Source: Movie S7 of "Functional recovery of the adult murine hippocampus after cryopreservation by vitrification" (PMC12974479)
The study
The authors load adult mouse (C57BL/6J) brain tissue with a cryoprotectant mixture called V3 (dimethyl sulfoxide, ethylene glycol, formamide and polyvinylpyrrolidone), cool it to cryogenic temperature, rewarm it and assess its condition. They vary V3 concentration and rewarming speed to find conditions that limit ice formation.

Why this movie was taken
It belongs to a series of slow-rewarming movies at different V3 concentrations. Here a brain slice (slices in the study are horizontal, 350 µm thick, and contain the hippocampus) was loaded with 59% w/v V3, cooled, covered with isopentane at -160 °C and allowed to rewarm slowly. Single-panel stereomicroscopy, lit from behind, with no fluorescent marker or stain; the readout is how light passes through the tissue (glassy tissue looks transparent, crystallized tissue opaque). The slice lies on a polyester mesh, mesh size 74 µm, which can serve as a scale. No clock or temperature is visible in the two frames checked; frame interval, playback speed and total duration are not stated.

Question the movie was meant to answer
Does the appearance of the slice indicate ice at any stage of slow rewarming at this V3 concentration, and if so, when and where?

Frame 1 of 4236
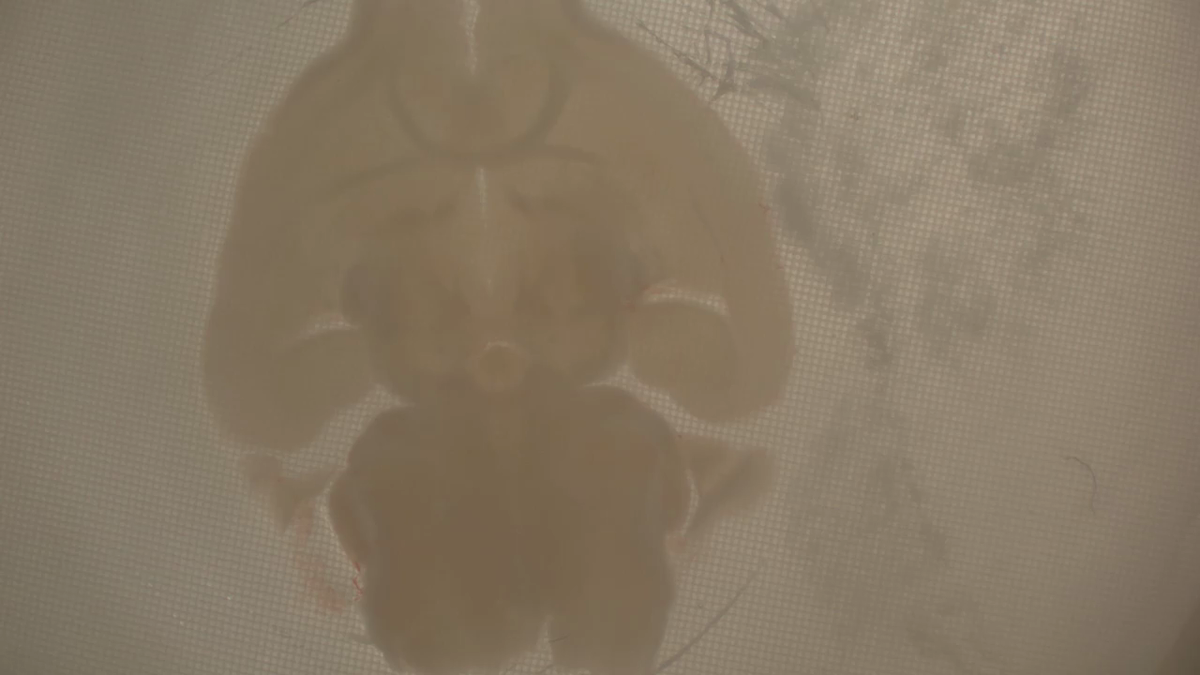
This is a horizontal slice of adult mouse brain, cut ventrally enough to show the U-shaped anterior commissure, the slit of the third ventricle behind it, and the ventral hippocampus curled beneath the ventricular cleft in each hemisphere. In life, neurons, glia and their processes are packed in a thin, water-rich extracellular space, and membranes and synapses depend on that water staying liquid. V3 replaces much of the water, so that on cooling the remainder should become too viscous to crystallize and solidify as a glass. Slow rewarming is the harder test: above the glass transition, molecules regain mobility, and ice nuclei formed during cooling have time to grow before they melt.

The slice now looks consistent with a largely glassy state. Light passes fairly evenly through cortex and hippocampus, without sharply bounded opaque patches. The commissure and the caudal brainstem are darker, but they follow anatomy and match left to right, so dense myelinated fibres probably scatter the light there. The mesh is hard to see through the tissue, so fine ice cannot be excluded. The grey patches and needle-like forms beside the slice lie outside the tissue and may be frost or frozen residue; they do not show ice within it.

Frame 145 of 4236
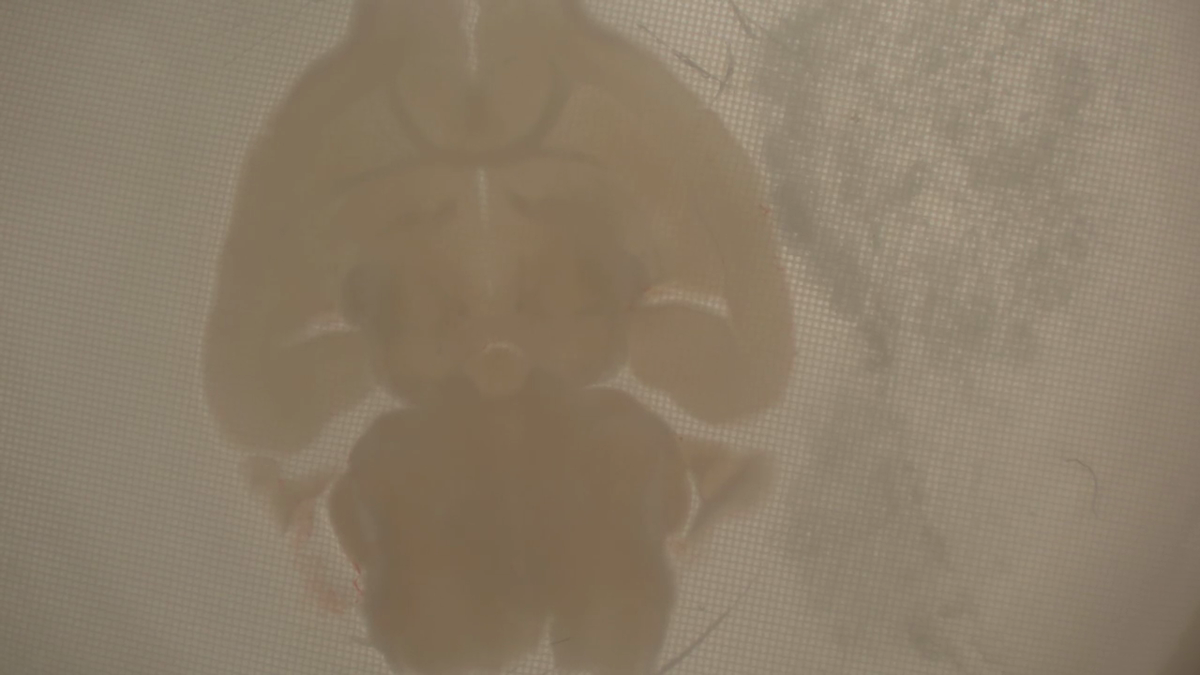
The slice shows no sign of crystallizing over this interval. Cortex, ventral hippocampus and the tissue around the third ventricle pass light as before, and no cloudy patch has appeared or spread. The anterior commissure and brainstem remain the darker regions without extending beyond their anatomical borders, which supports myelin scattering rather than growing ice.

The tissue is probably still so cold that water and V3 molecules barely move, so any nuclei left from cooling could not grow to a visible size. With no temperature readout, this stability cannot yet be credited to the 59% V3: a glass that would crystallize on further warming could look the same now.

Only the surroundings change. The grey mottling beside the slice becomes somewhat more extensive, and some needle-like forms have shifted or gone, as expected if they are loose frost in the isopentane. None of this crosses into the tissue.

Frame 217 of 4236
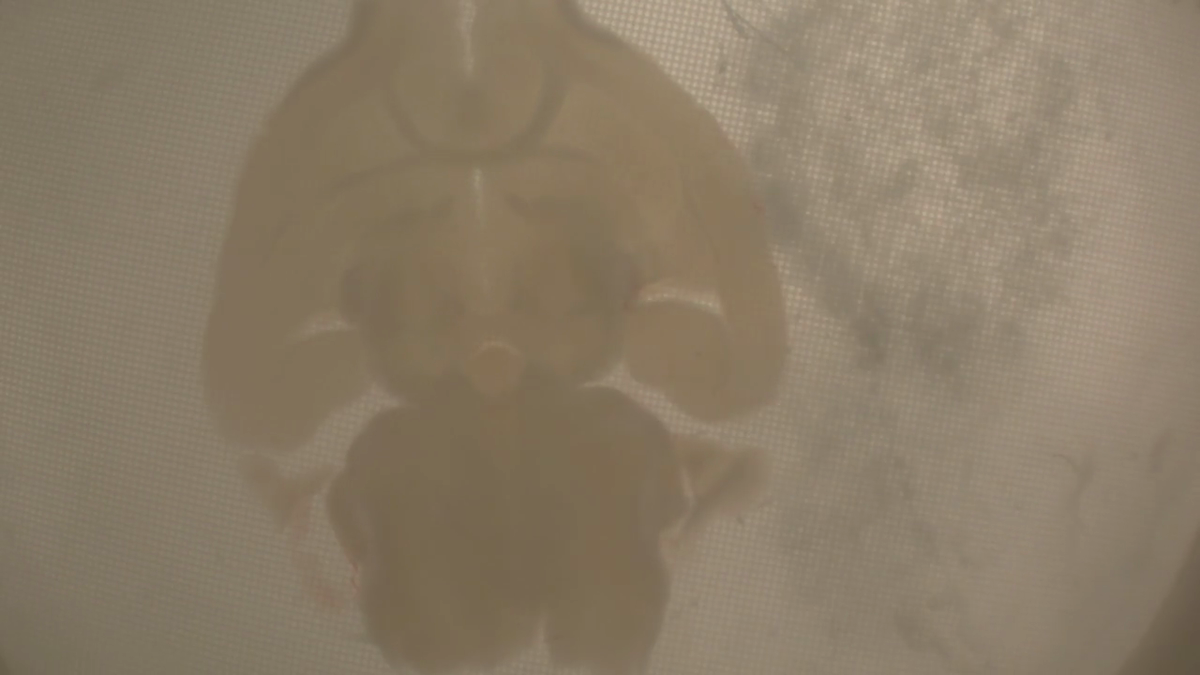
The slice stays in the same optical state through a handling step: a clear tube, probably a pipette, passes over cortex and midline and is withdrawn, and the tissue beneath looks as it did before. Cortex, both ventral hippocampi and the tissue flanking the third ventricle still transmit light without a cloudy focus, and no crack is evident. The commissure and fibre-rich regions look slightly crisper within the same anatomical borders, so a changed liquid layer or focus explains this better than crystals growing in the tissue.

The operator may be adding or mixing isopentane, though no liquid transfer can be seen. Fresh cold isopentane would delay warming, so this stability still says little about whether 59% V3 blocks ice growth once molecules become mobile. Needle-like forms beside the brainstem are gone afterwards and the mottling outside the cortex has rearranged, supporting the view that this is loose material outside the tissue.

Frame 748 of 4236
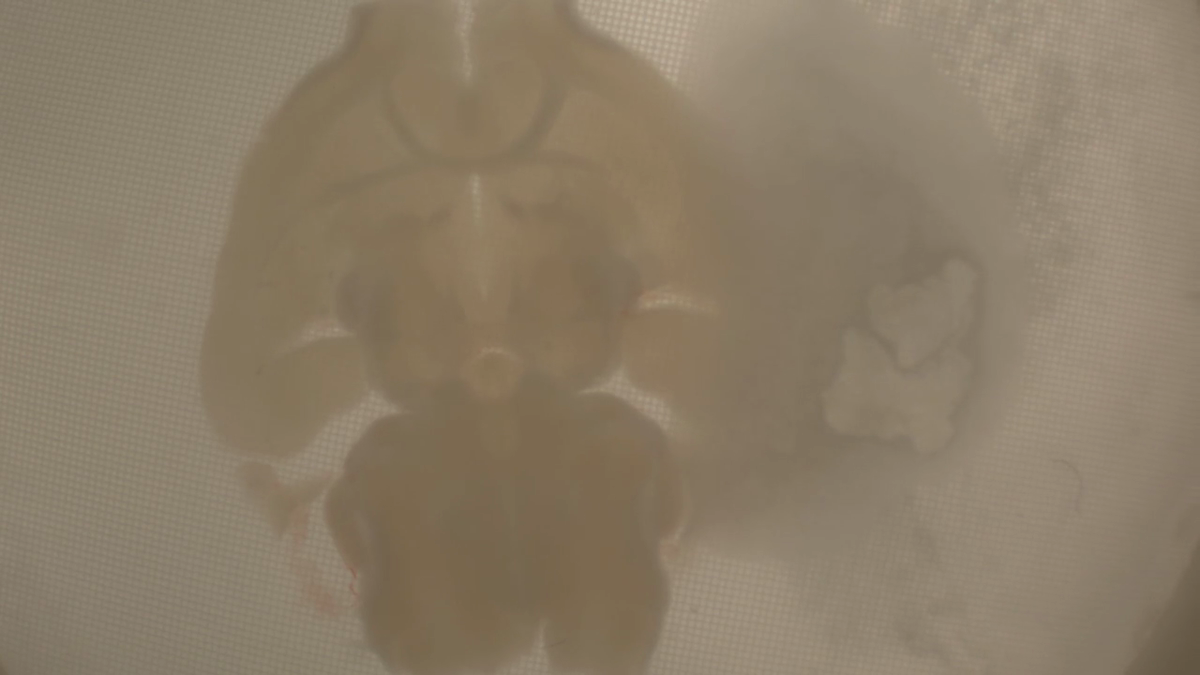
The whole slice is veiled and then reappears, with no sign that ice caused it. The commissure, third-ventricle borders and both hippocampi lose contrast gradually, are faintest around frame 350 and are distinct again by about 450. The bare mesh near the slice softens as well, and the tissue dims by only a few percent, so fog or disturbed isopentane above the brain is the likelier cause. In the study's 56% slow-rewarming movie, crystallizing tissue instead darkens strongly while the mesh around it stays visible.

As the veil lifts, it condenses beside one hemisphere into a hazy mass whose paler, irregular centre takes shape over roughly 100 frames. It first covers that lateral cortex, moves off it, then drifts back and by the end veils the lateral cortex and outer ventral hippocampus again. It is probably frost or frozen material floating in or on the isopentane: it hides mesh and tissue alike, ignores anatomical borders, and moves while the brain stays put. Ice in this strip cannot be excluded until the mass clears. The other hemisphere passes light as before, so its water and V3 are probably still glassy or too viscous for visible crystal growth.

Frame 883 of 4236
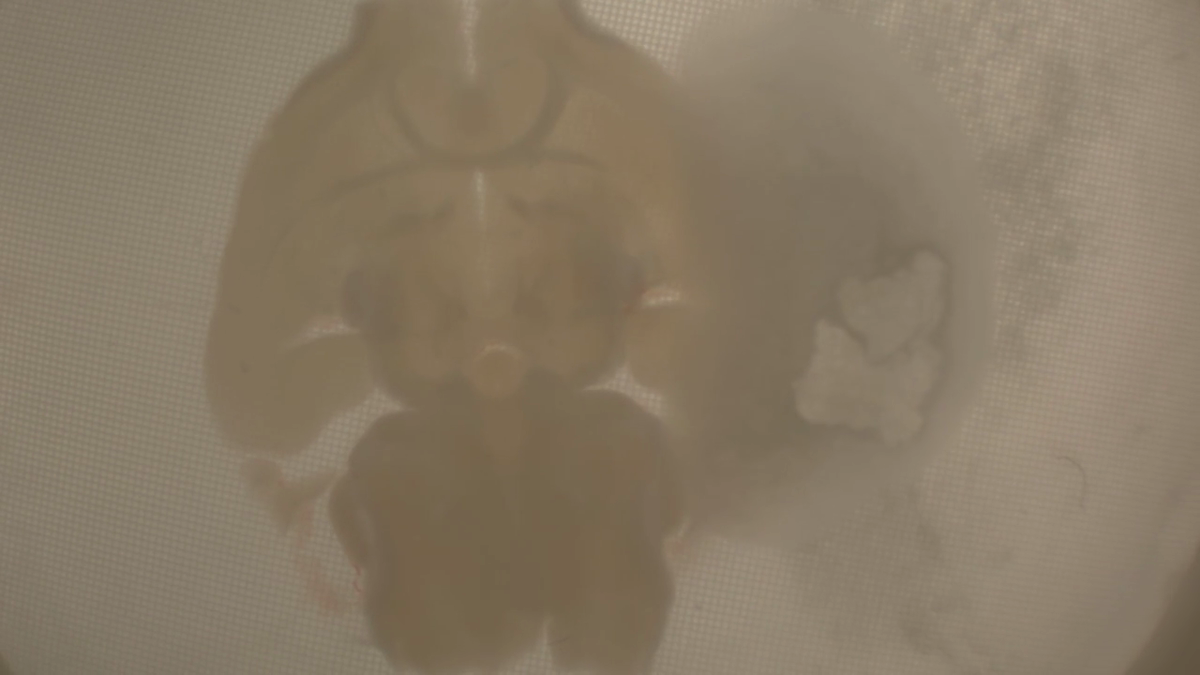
The slice still shows no ice front or cloudy focus, so its water and V3 probably remain glassy or too viscous for crystals to grow to a visible size. Cortex and ventral hippocampus in the unobscured hemisphere transmit light much as before.

The one gradual change in the tissue is around the caudal third ventricle, where small paired dark spots become more distinct on either side of the midline. Their mirror symmetry and lack of spread fit compact fibre bundles, possibly the fornix columns or mammillothalamic tracts, seen more clearly through a changing liquid layer or focus. Early ice in poorly permeated, myelin-rich tracts could also darken them symmetrically, but should then intensify or spread beyond their borders, so these spots are worth following.

The hazy mass drifts slightly toward the brain, while the slice barely shifts. This supports its being outside the tissue, but the veiled lateral cortex still cannot be assessed for ice.

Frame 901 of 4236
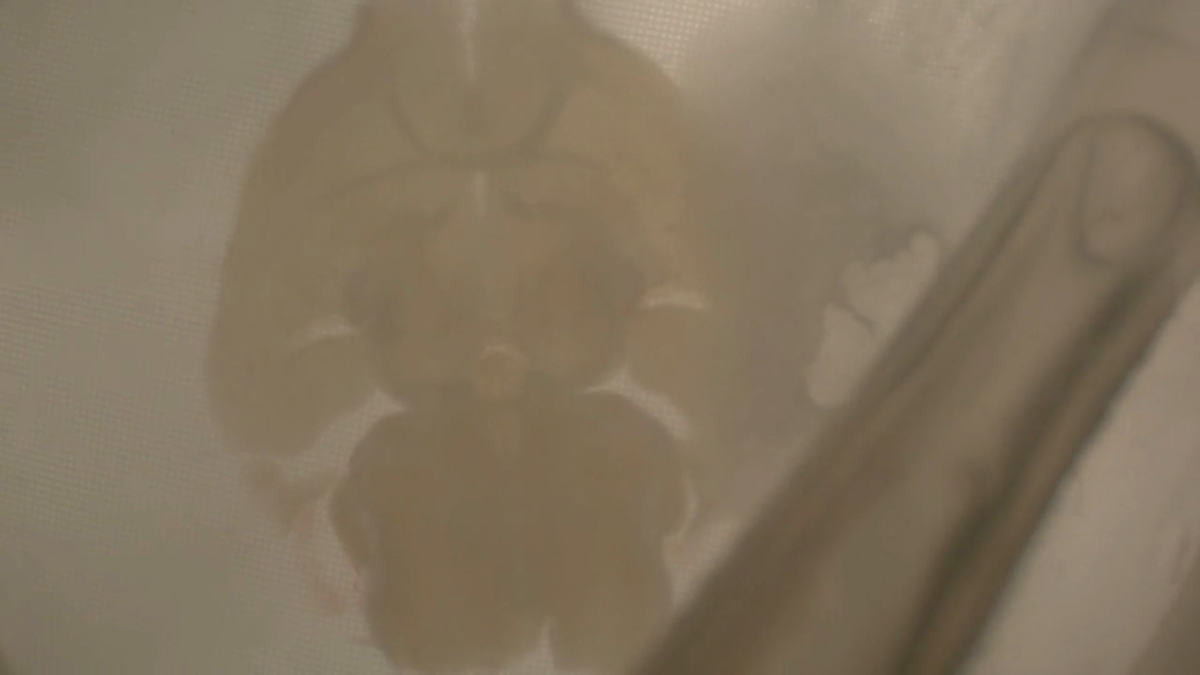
The slice shows no ice forming here; what changes is the view through the liquid above it. As a clear tube, probably the pipette again, enters beside the brain, the commissure, the third-ventricle borders and the paired dark spots all lose contrast. The bare mesh beside the unobscured hemisphere blurs with them, so a disturbed isopentane layer, fog or a focus shift explains this better than crystals scattering light within neurons and glia.

The paired spots fade within a few frames instead of intensifying or spreading. That weakens the early-ice alternative and favours fibre tracts whose visibility depends on the optics, although the softer view could now hide a faint cloudy focus.

The haze over the opposite lateral cortex looks thinner, and the outer ventral hippocampus is somewhat easier to make out, with no sharply bounded opacity visible there. The operator may be adding isopentane or trying to remove the frozen material, but neither is visible. Added cold liquid could again delay warming.

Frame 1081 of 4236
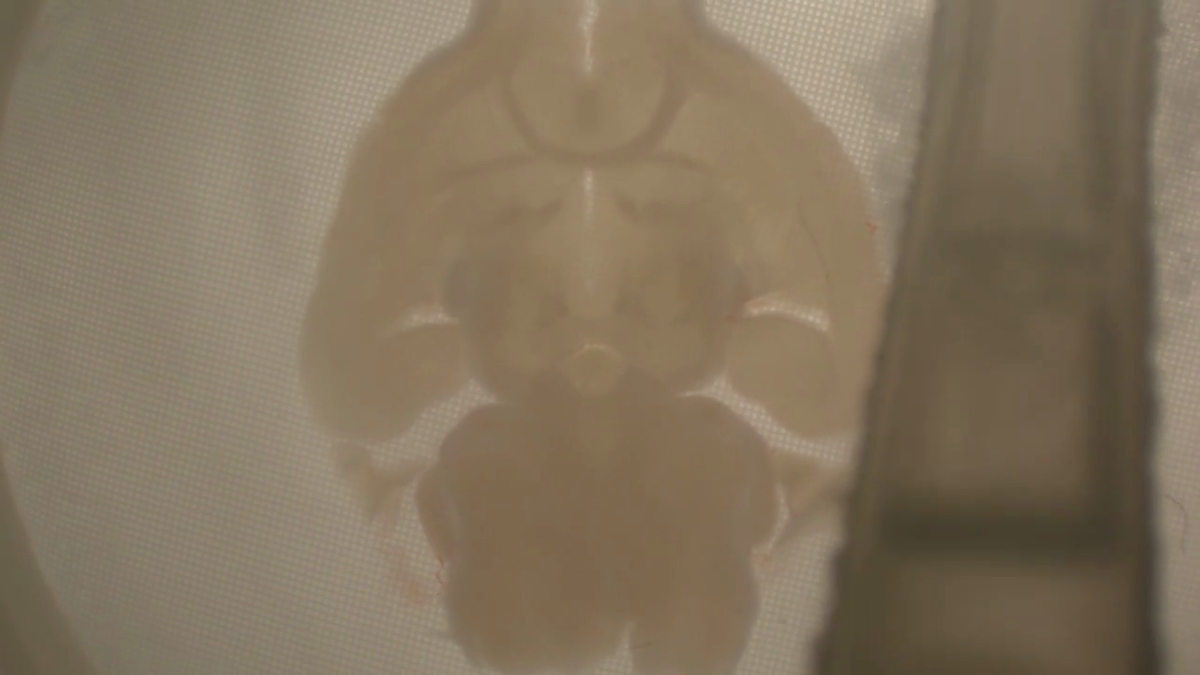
The slice passes a check that was not possible before: its previously veiled lateral cortex and outer ventral hippocampus come into view and transmit light much like the opposite hemisphere, with no cloudy patch. This lifts the earlier reservation about that strip. The haze clears within about 30 frames of the tube's arrival, leaving grainy mottling on the bare mesh, so it was probably floating frost that the operator removed or dispersed.

The commissure and third-ventricle borders soften, then sharpen again as the tube returns. Ice that scatters light would not be expected to come and go with handling, so this reversal supports an optical cause in the overlying liquid. The tissue is probably still glassy or too viscous for visible crystal growth.

The fine dark curved line in the uncovered lateral cortex can be seen again. It was already there in the first frames, so it is not a crack opened by warming. A fibre-tract border or a surface fibre is likelier, although a crack left from cooling cannot be excluded. It does not cloud the tissue around it, so it gives no evidence of ice.

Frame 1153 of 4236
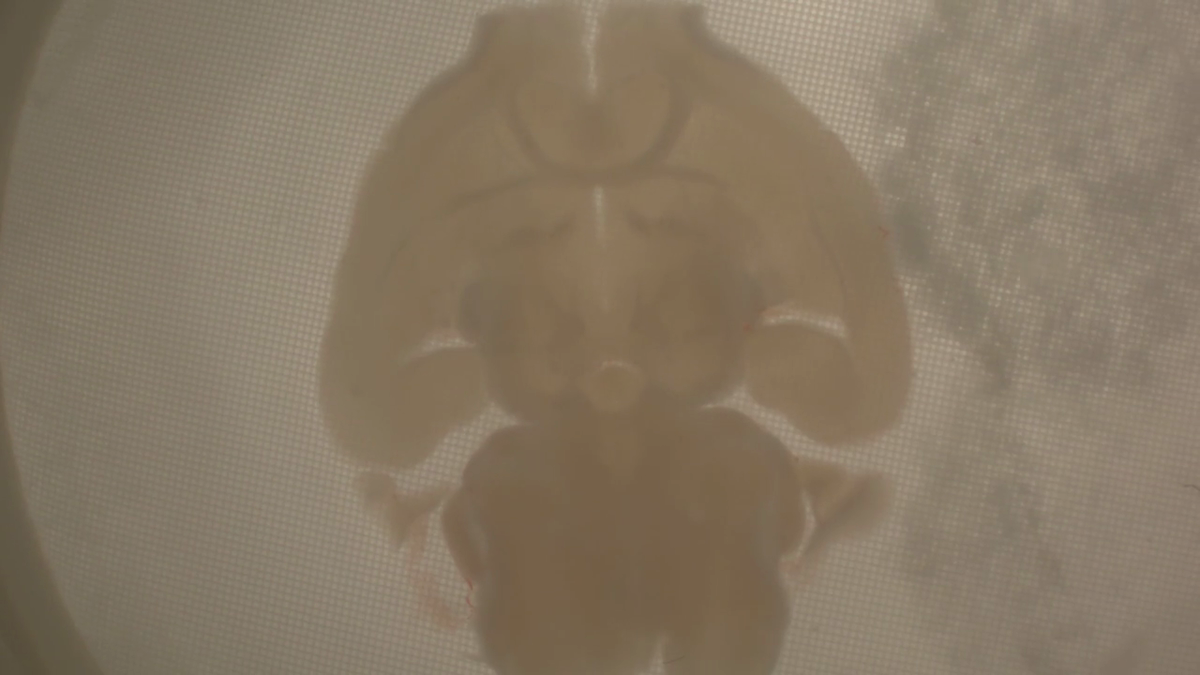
The slice comes through being moved with no sign of ice. The operator shifts dish and view so far that the caudal brain leaves the field for a few dozen frames, then largely restores them; brain, mesh and dish rim travel together, so this is not tissue contracting or swelling. Once back in view, cortex, both ventral hippocampi and the lateral strip cleared earlier show no cloudy focus, and no new crack is evident. The commissure and paired dark spots blur during the movement and recover within the same borders, again favouring optics over crystals.

The tissue ends about 8% darker than before the move, while the bare mesh dims by only about 3 to 5%. Lighting therefore explains part of it, and altered liquid or fog above the slice may explain the rest. The drop is similar in cortex, deep tissue and brainstem, with no front or focus, and far smaller than the roughly 25 to 35% loss relative to mesh when the 56% slice crystallizes, so it is weak evidence for ice. The curved line in the lateral cortex is fainter and has not spread, as expected of a fibre-tract border.

The mottling beside the cortex keeps its place relative to the slice, so this residue is probably settled on or near the mesh. It stops at the cortical edge.

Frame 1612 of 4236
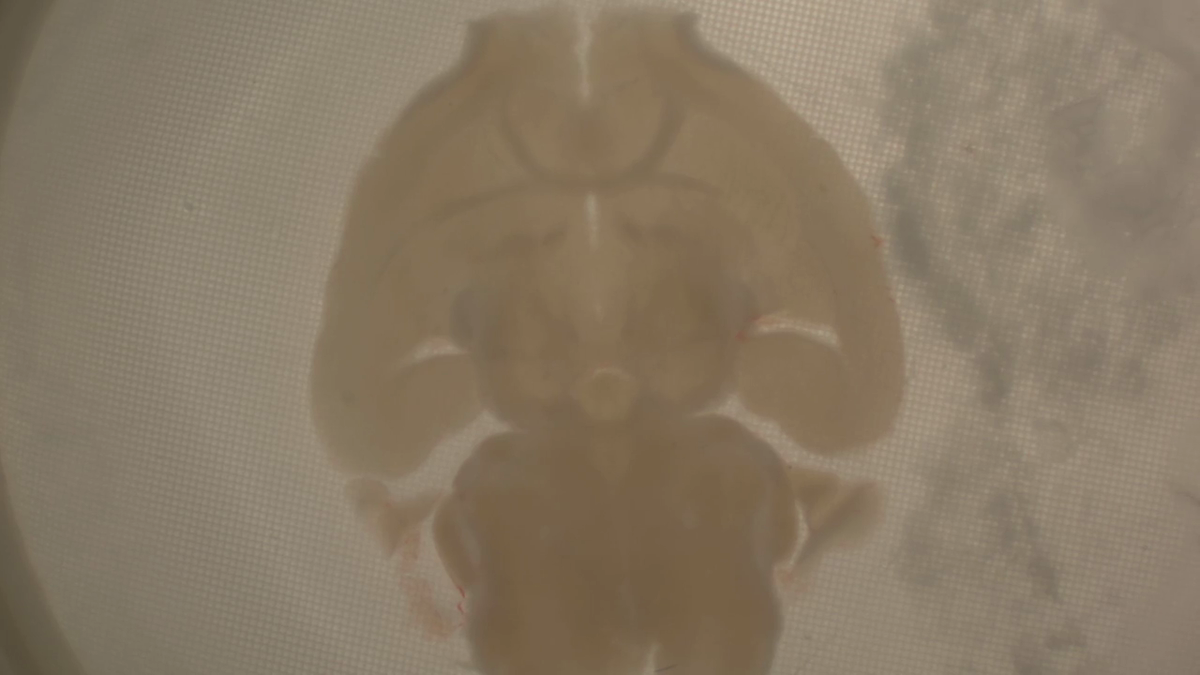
The slice stays free of visible ice through this long, largely undisturbed stretch. Cortex, both ventral hippocampi and the brainstem keep their light transmission, and no cloudy front enters from the cut edges or ventricles. The water and V3 are probably still glassy or too viscous for crystals to reach a visible size, but without a temperature readout the tissue may not yet have reached the range where ice grows fastest.

Small red threads at the lateral cortical edge and beside the ventricular cleft, probably blood left in surface and choroid plexus vessels, keep their places on the tissue, so there is no sign of swelling or contraction.

At the end, a faint streaky texture shows lateral to one limb of the commissure, probably in striatum. Other borders sharpen too, so striatal fibre bundles coming into focus are likelier than ice; because it lacks a clear mirror partner, it should be followed.

A new haze over the distant mottling is outside the tissue.

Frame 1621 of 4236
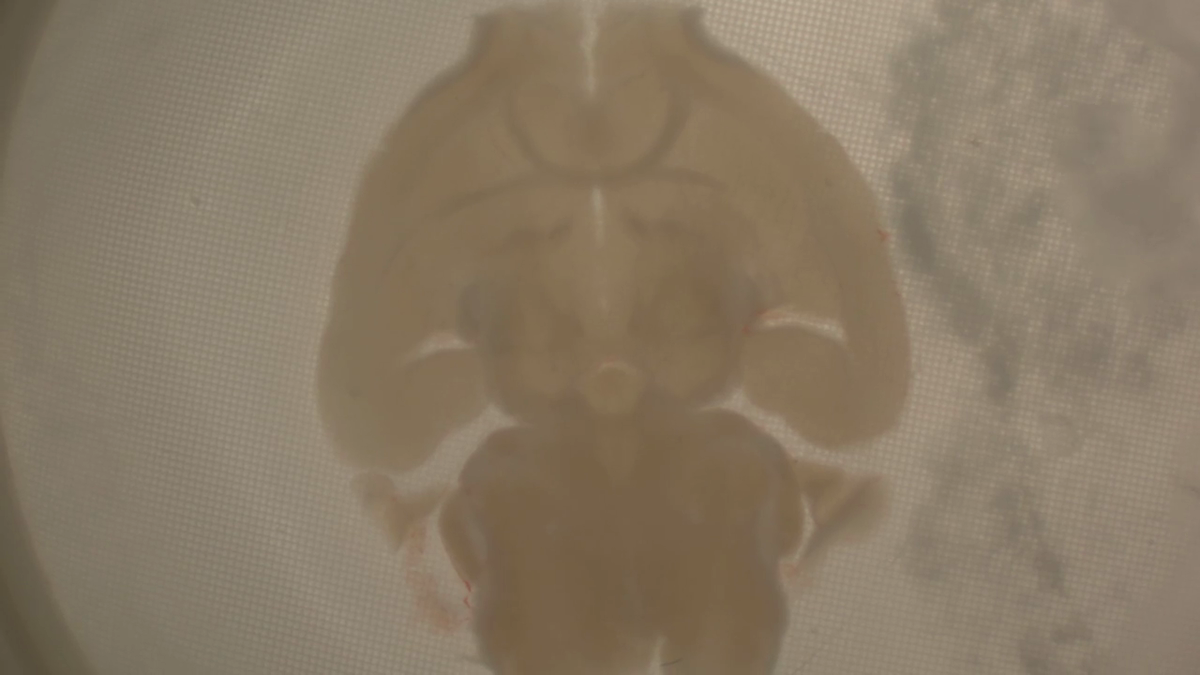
The slice shows no new ice, and the streaky texture flagged lateral to the commissure, probably in striatum, has become much fainter rather than denser or wider. Growing crystals should not fade unless they melt, and melting would be unlikely to happen as suddenly as this. The fading comes with a small, abrupt shift of brain, mesh and residue together, so a nudge of the dish or a change of focus or overlying liquid explains it better. That favours striatal fibre bundles, or something in the liquid above, over ice, although the changed view could also hide a faint patch.

Cortex, both ventral hippocampi and brainstem transmit light as before, to within about 1%, and so does the bare mesh. The blood-like threads at the lateral cortex and ventricular cleft move with the slice, so the tissue is being displaced, not swelling or shrinking. The water and V3 probably remain glassy or too viscous for visible crystal growth.

